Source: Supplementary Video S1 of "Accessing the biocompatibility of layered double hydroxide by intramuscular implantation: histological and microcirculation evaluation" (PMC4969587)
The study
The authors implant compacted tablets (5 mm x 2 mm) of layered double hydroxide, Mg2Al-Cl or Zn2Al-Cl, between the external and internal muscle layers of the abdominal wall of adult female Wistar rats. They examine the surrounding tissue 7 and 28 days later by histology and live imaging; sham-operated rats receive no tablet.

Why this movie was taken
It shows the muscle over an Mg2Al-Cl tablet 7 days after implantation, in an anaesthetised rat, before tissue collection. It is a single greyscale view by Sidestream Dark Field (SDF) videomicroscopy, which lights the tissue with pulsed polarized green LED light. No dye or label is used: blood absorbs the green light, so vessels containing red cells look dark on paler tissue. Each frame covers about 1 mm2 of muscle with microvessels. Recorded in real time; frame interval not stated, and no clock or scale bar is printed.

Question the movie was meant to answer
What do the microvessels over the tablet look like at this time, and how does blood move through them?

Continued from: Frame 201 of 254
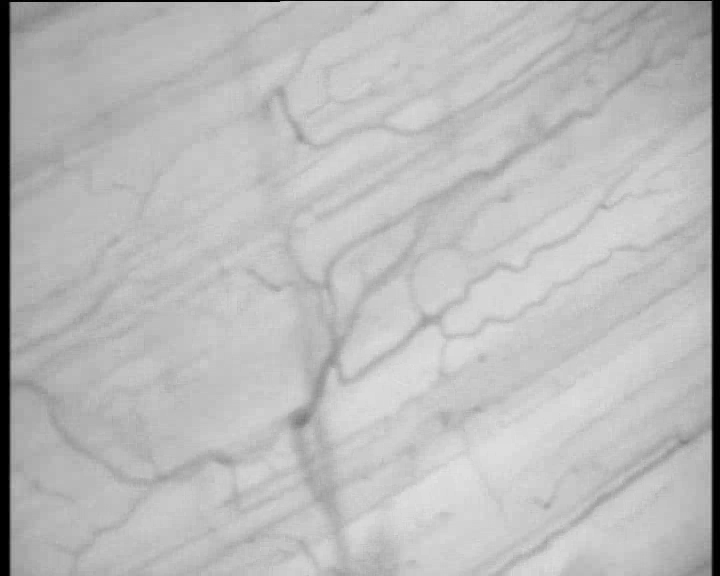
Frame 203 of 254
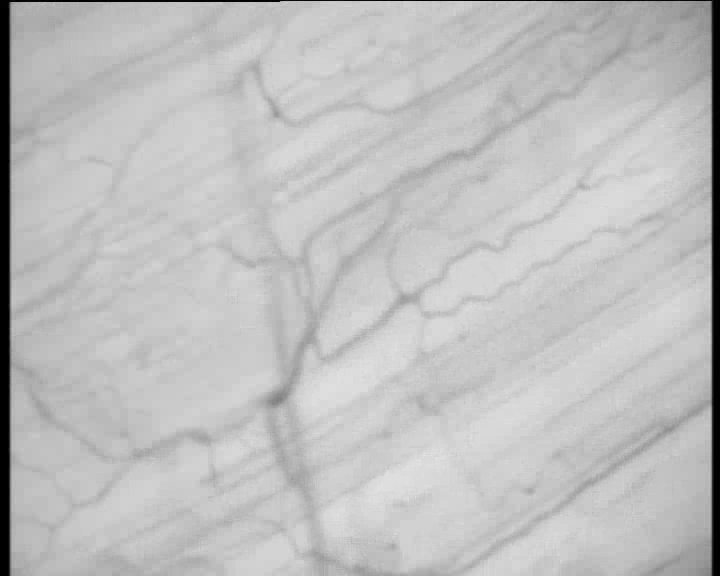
The abdominal wall is now recoiling from its fifth breath, so the sharp bend at frame 201 was most likely the start of expiration. Fibres and vessels keep moving mainly across the fibre direction in two large steps, the second slightly smaller, as in the fourth recoil. This return began about 37 frames after the last rather than 42, so the rhythm varies a little.

The sheet again moves unevenly. Muscle around the linked fine vessels travels further than muscle beyond the wavy branches, and this repeat suggests tilt or slight shear in the breathing wall rather than a chance slip. The trunk's dark end draws about 3% farther from the wavy branch point, yet the spacing of landmarks along the fibres across the sheet stays within about 1%. The fibres are therefore not shortening, nor clearly stretching; a dark end that marks where the vessel dives would shift in this way as the tissue tilts or changes depth.

One limb of the small loop fades while the deeper crossing pair and the long curved vessel beyond it become easier to follow, which again fits a change of depth. The main columns stay filled without visible leakage; flow direction remains unresolved.

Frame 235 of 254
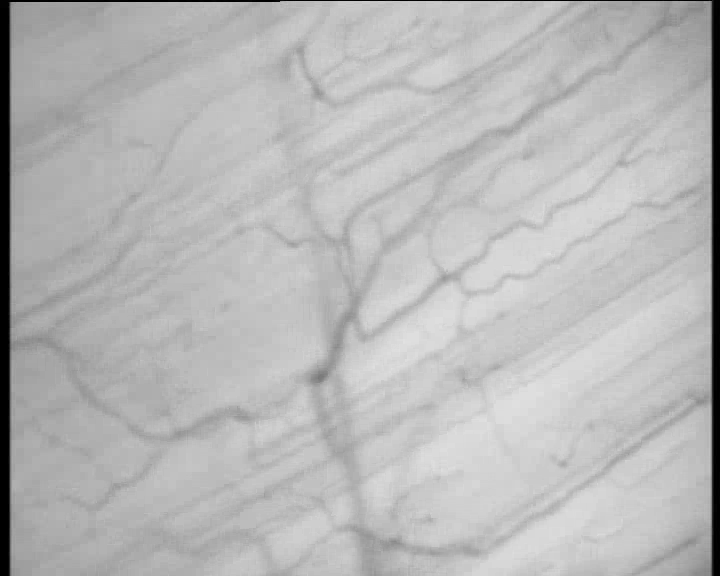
The abdominal wall finishes its fifth recoil by about frame 208, passes through a longer, quieter phase and then begins a sixth outward excursion near frame 231. This onset comes roughly 40 frames after the last, as expected for slow breathing. The pause is not quite still: the muscle creeps by most of a fibre's width, increasingly along its fibres, before moving much faster. It again rests more than a fibre's width beyond its previous resting place. Repeated overshoot points to slip against the probe or gradual settling of the wall on top of elastic recoil.

The fibres again show no clear shortening, because landmarks along them keep their spacing. The trunk's dark end comes back about 3% closer to the wavy branch point after moving away in recoil, more likely an effect of tilt or depth where it dives than of contraction. The small loop beside the upper wavy branch stays traceable through the pause, suggesting that motion blur contributed to its fading during recoil; it is not a marker of the late lift alone. As the wall lifts, the deeper pair pales in part, consistent with changing depth.

The trunk and main branches remain filled at similar calibre without visible leakage. Their uniform red-cell columns still reveal neither flow speed nor direction.

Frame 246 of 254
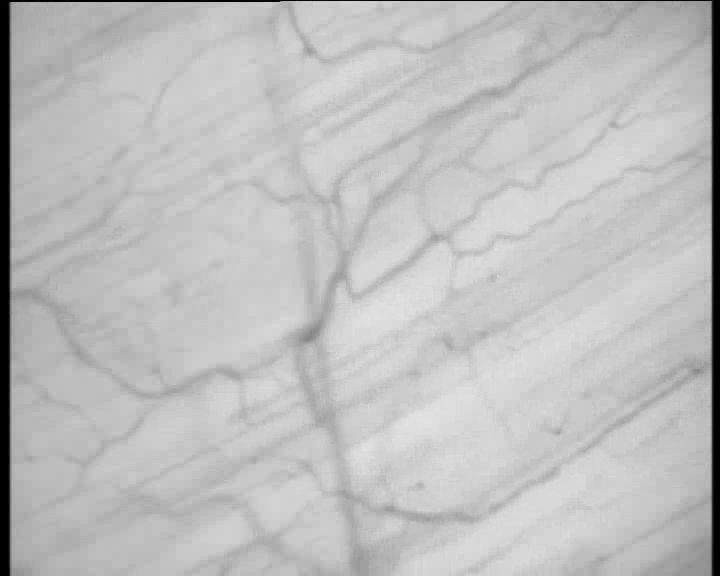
The abdominal wall finishes its sixth lift, the largest so far, and swings into recoil, keeping slow breathing as the best explanation. Fibres and vessels first slide outward obliquely, about equally along and across the fibres, slow as they turn near frames 241 to 242, then return quickly and mostly across the fibres. This return starts roughly 41 frames after the last.

Muscle around the long curved vessel again travels further than muscle beyond the wavy branches, supporting tilt or slight shear. The trunk's dark end again shifts slightly away from the wavy branch point in recoil, while landmarks along the fibres keep their spacing, so fibre shortening still has no support.

During recoil the long curved vessel can be traced almost continuously up to the trunk's dark end. The two probably join there, so the trunk may be continuous with this vessel as well as dipping in depth, though overlap at different depths could look the same. A dark speck appearing near the twig keeps its place from frame 244 to 246, so it is unlikely to be a travelling red cell. The main columns stay filled without visible leakage; flow direction remains unresolved.

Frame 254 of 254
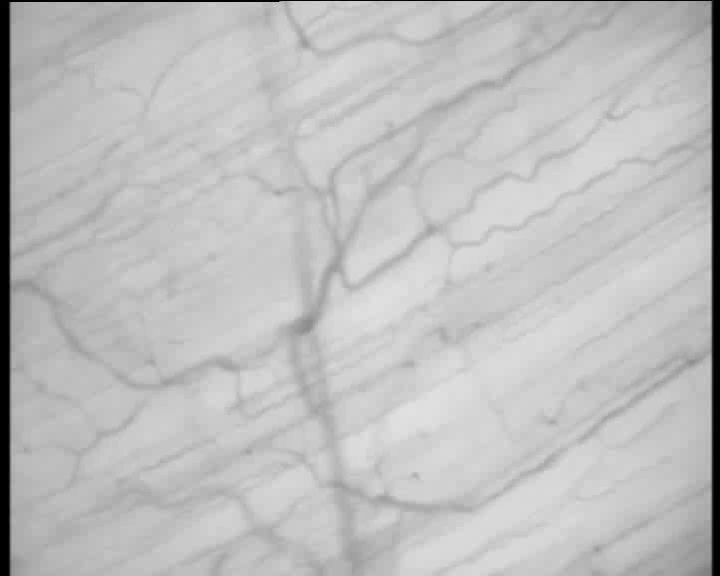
The abdominal wall settles from its sixth recoil as the recording ends. Fibres and vessels drift on together by less than a fibre's width, with steps that become small after about frame 248 but do not quite stop, as expected of passive tissue relaxing late in expiration. The muscle again comes to lie more than a fibre's width beyond its previous rest, so each of the last three breaths has moved it on, probably through slip against the probe or settling of the wall. Landmarks along the fibres keep their spacing to within about 2% of the start, so fibre shortening remains unsupported.

As the motion slows, a faint curved twig joining the vessel beyond the deeper pair becomes easier to trace, probably through less blur or a change of depth rather than new filling. The long curved vessel stays traceable to the trunk's dark end, modestly supporting a junction. The specks near both twigs move with the tissue, so they are probably fixed features rather than travelling red cells.

Across six breaths the main vessels over the tablet stay filled, with no visible collapse or leakage. That suggests preserved perfusion, but filling alone does not prove flow: its direction and speed remain unresolved, and the wavy branches cannot be attributed to the implant without sham tissue.

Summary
Abdominal-wall muscle over the implant is supplied by red-cell-filled microvessels, most of them following the fibres and joined by short cross-connections. A central trunk divides into branches, two of them wavy, above a deeper crossing pair, perhaps arteriole and venule. The main change is mechanical. The wall makes six outward excursions, with rapid returns near frames 38, 80, 123, 165, 202 and 243, 37–43 frames apart, and quieter pauses between them. Breathing with passive recoil is the best explanation. If the file plays at the 25 frames per second of standard video, that is about 36 breaths per minute, slower than the 50–64 reported for isoflurane-anaesthetised Wistar rats (PMC8144325) but of the same order. Recoil does not fully restore the muscle: it returns close to its start after the first breath, but each of the last three breaths leaves it more than a fibre's width beyond the previous rest. By frame 254 it lies roughly a quarter of a millimetre from its start, and the fibres have turned by a few degrees, probably through slip against the probe or settling of the wall. Spacing along the fibres stays within about 2%, so shortening has no support. The trunk's dark end does shift, ending about 8% farther from the wavy branch point, more likely by tilt or depth where it dives. Fine vessels appear and fade mostly with movement and focal depth, which argues against recruitment. The main branches stay filled at similar calibre, without visible leakage.

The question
The movie answers partly. It shows what the vessels look like: a branching, mostly continuous network, with fine anastomoses (frames 74 and 156), wavy branches and no visible haemorrhage or collapse from frame 1 to 254. It does not show how blood moves. In the quietest pauses (about frames 50–67 and 172–190), with tissue motion removed, the trunk and main branches carry only stationary patterns. In the authors' 28-day recording over the same material (Video S2), the same treatment shows streaks of blood travelling along a vessel. The authors describe flow as continuous here too; this file neither confirms nor contradicts that, because fast flow in uniform columns, lost detail from video compression and stalled blood could look alike. Persistent filling suggests preserved perfusion without proving it.

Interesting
1. Two neighbouring branches stay wavy through six breaths, while other vessels in the same muscle run nearly straight. General fibre shortening should buckle neighbours too, so local remodelling or normal slack is possible. The 28-day sham recording (Video S6) also contains a zigzag small vessel, so waviness does not require a tablet. The shape is certain, its cause is not. Test: measure tortuosity in sham and implanted muscle at several days and sarcomere lengths, with staining for vessel growth.

2. Muscle near the linked vessels or long curved vessel travels further in recoil than muscle beyond the wavy branches (frames 166, 203, 246). This could be shear between bundles, perhaps altered by the tablet, or merely surface tilt. Confidence is good for the difference, low for its cause. Test: three-dimensional tracking with and without a tablet, with the probe held by a stabiliser.

3. A long curved vessel appears to meet the trunk's dark end (frames 225 and 254), and another seems to leave the deeper pair for a vessel along the fibres. These may link superficial and deep networks, though overlap could mimic junctions. Confidence is moderate to low. Test: confocal imaging after intravascular dye, which could also show flow direction.

